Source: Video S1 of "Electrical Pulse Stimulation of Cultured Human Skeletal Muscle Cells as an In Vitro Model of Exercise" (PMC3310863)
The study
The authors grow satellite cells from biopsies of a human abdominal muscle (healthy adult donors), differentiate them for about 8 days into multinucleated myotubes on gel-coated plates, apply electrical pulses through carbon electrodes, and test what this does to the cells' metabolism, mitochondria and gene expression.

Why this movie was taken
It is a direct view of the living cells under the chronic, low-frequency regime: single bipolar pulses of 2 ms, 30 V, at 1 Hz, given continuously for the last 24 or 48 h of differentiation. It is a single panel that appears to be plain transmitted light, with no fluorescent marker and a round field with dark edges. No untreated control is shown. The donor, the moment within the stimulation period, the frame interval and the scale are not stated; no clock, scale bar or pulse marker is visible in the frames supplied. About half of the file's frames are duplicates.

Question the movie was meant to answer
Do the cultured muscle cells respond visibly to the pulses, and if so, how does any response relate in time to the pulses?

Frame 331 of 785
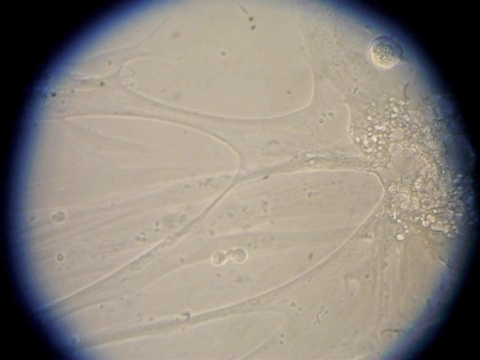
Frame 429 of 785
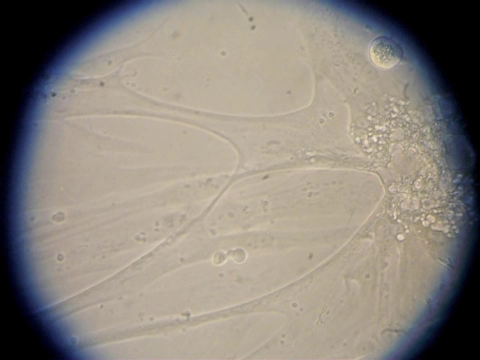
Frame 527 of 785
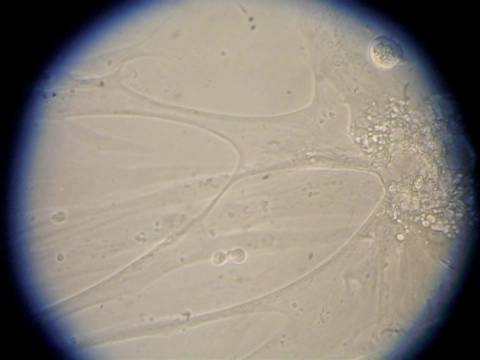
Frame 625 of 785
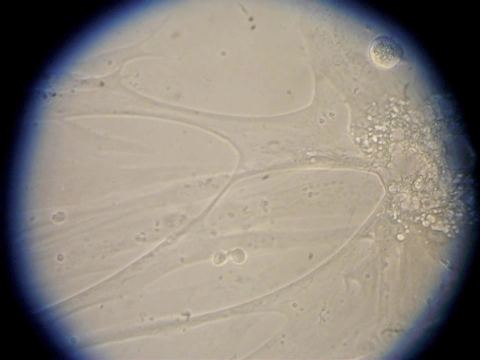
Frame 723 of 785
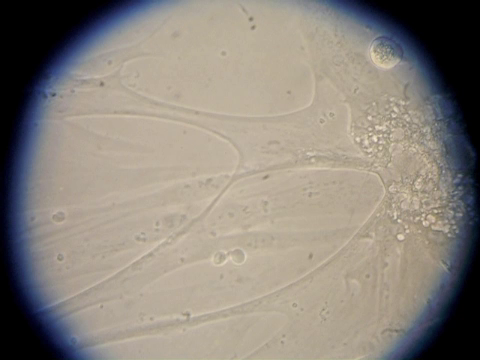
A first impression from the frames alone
Bundles start together but relax at different rates, and the diagonal settles later than the branch point it joins. Seen: onset is shared within about two frames. The oval border and branch point are nearly at rest about ten frames after the twitch, while the lower arc and diagonal take about fifteen. The diagonal meets the branch point, so a single elastic recoil does not easily explain this. Inference: individual myotubes may differ in calcium clearance or myosin type even under the same pulse. Alternatively, local drag and anchoring differ, or the diagonal relaxes slowly sideways while its end is held by the stiffer strand. Adult muscle is known to show relaxation differences with SERCA and myosin isoform, but neither is imaged here.

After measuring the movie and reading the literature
Linked muscle-cell strands relax at different speeds
In one filmed dish of human muscle cells paced by electric pulses, connected strands all twitch together, but the lower strands take longer to settle than the branch point in every one of 19 beats measured; why they do so is not known.

What causes the difference cannot be settled from this file: calcium, force, myosin and passive recoil were not recorded, and there is no second movie. What can be settled is that the difference is real in this one field.

The cells twitch once per 24.97 file frames, as expected for 1 Hz pacing if playback is about 25 frames per second. All eleven tracked regions start together within the sampling limit. Letting go is different. The low diagonal falls to a quarter of its peak later than the branch point in 19 of 19 cycles, by 2.9 frames on average; the middle of the lower arc does so in 19 of 19, by 2.3. A second tracker and a second colour channel agree, and background does not beat. These are repeated beats of the same cells, not independent cultures.

The split is graded rather than two clean classes. The oval top already lags the branch in 19 of 19 cycles, and the right arc lags the oval tip in only 16 of 19. The diagonal is also not one slow strand. Its upper end, beside the branch, moves down and right and relaxes fastest; its lower stretch moves the opposite way and relaxes slowly, with an untidy reversal zone between.

Two contractile groups that fire together but release at different rates would explain this, with edges showing the balance of opposed pulls. A second time course is reproducible between odd and even beats, though it is under 2% of the variance once drift is removed. Ordinary linear drag fails, because it would also have slowed the rise. However, one common force with drag acting only during recoil fits the slow strands almost as well, and muscle that is softer when relaxed could behave so. I put the first at about 0.45 and the second at about 0.40. Attempts to find the slow cells by tracking granules gave inconsistent values.

The reader's observation therefore stands, while the suggested calcium or myosin difference is untested. The paper says only that contractions were synchronous with the pulses; its five figures show no movement. Relaxation times of individual paced myotubes have been measured from video before, so variation itself is known. What remains new is its appearance between joined strands under one pulse, in one field. Calcium imaging together with movement, and a cut to measure passive recoil, would decide between the two accounts.

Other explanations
1. One common force time course with local mechanics that matter mainly in recoil (drag, gel, anchoring; active muscle stiffer than relaxed muscle). About 0.40 (raised). For: recoil-only lag of 1.2-2.4 frames reproduces the four slow strands with rms 0.030-0.058; attachments are not visible. Against: slightly worse than the mixture, and much worse (0.063-0.079) if the fastest region, upper diagonal, is the driver; that region is small and near the null, so this is weak.

2. One driver with geometric nonlinearity (slack strand, saturating sideways deflection). About 0.10. For: slow against fast decay follows a power 0.67-0.82. Against: predicts 0.89-1.01 in 9 rise samples where the slow strands show 0.71-0.76. Exposure blur weakens this.

3. Codec, focus or tracking artefact. Under 0.05. Against: two trackers, two channels, static controls, 19/19 cycles.

4. Pure amplitude effect. Rejected: upper diagonal has 0.6 px and is fastest, low diagonal 1.35 px and slow, branch 2.0 px and fast.

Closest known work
Nearest: PMC10427763 (opened, keyword passages): video tracking of paced myotubes gives relaxation time per individual myotube as box plots (22 untrained, 36 trained) and notes 'heterogeneity of contraction along the muscle cell'. Same: relaxation differs between and along myotubes in video. Left as new: the difference between mechanically joined strands under the same pulse, with a direction reversal along one strand, in one field of human cells.
PMC10640616 (opened): two C2C12 myotubes in one field differ in following pulses; skipped beats, not relaxation rate.
PMC2883552 (opened): cultured rat myotubes, half-relaxation about 234 ms, averaged; here about 0.24-0.32 s from half-rise for the listed strands except the upper diagonal, if a cycle is 1 s.
PMC4545874 (opened): human myotubes clear calcium slowly (888 against 146 ms after a train) with little SERCA; makes a calcium cause possible, no movement or neighbour comparison in passages read.
PMC12820078 (opened): no relaxation comparison in passages read.
PMC4574010: not opened, listing only.

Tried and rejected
Linear drag: fails at onset. Static geometry: disfavoured, limited by blur. Amplitude: rejected. Artefact of one tracker or channel: rejected. Recoil-only lag: tested, NOT rejected. Granule tracking to find driver cells: inconsistent between epochs, dropped as evidence. 4.2% second component: replaced by 1.4-1.9% after detrending. Patch (270,176) beside a dark granule gave a discordant slow value (1.15) on the fast strand and was not relied on. The first onset detector stopped at frame 605; a phase grid covered all cycles.

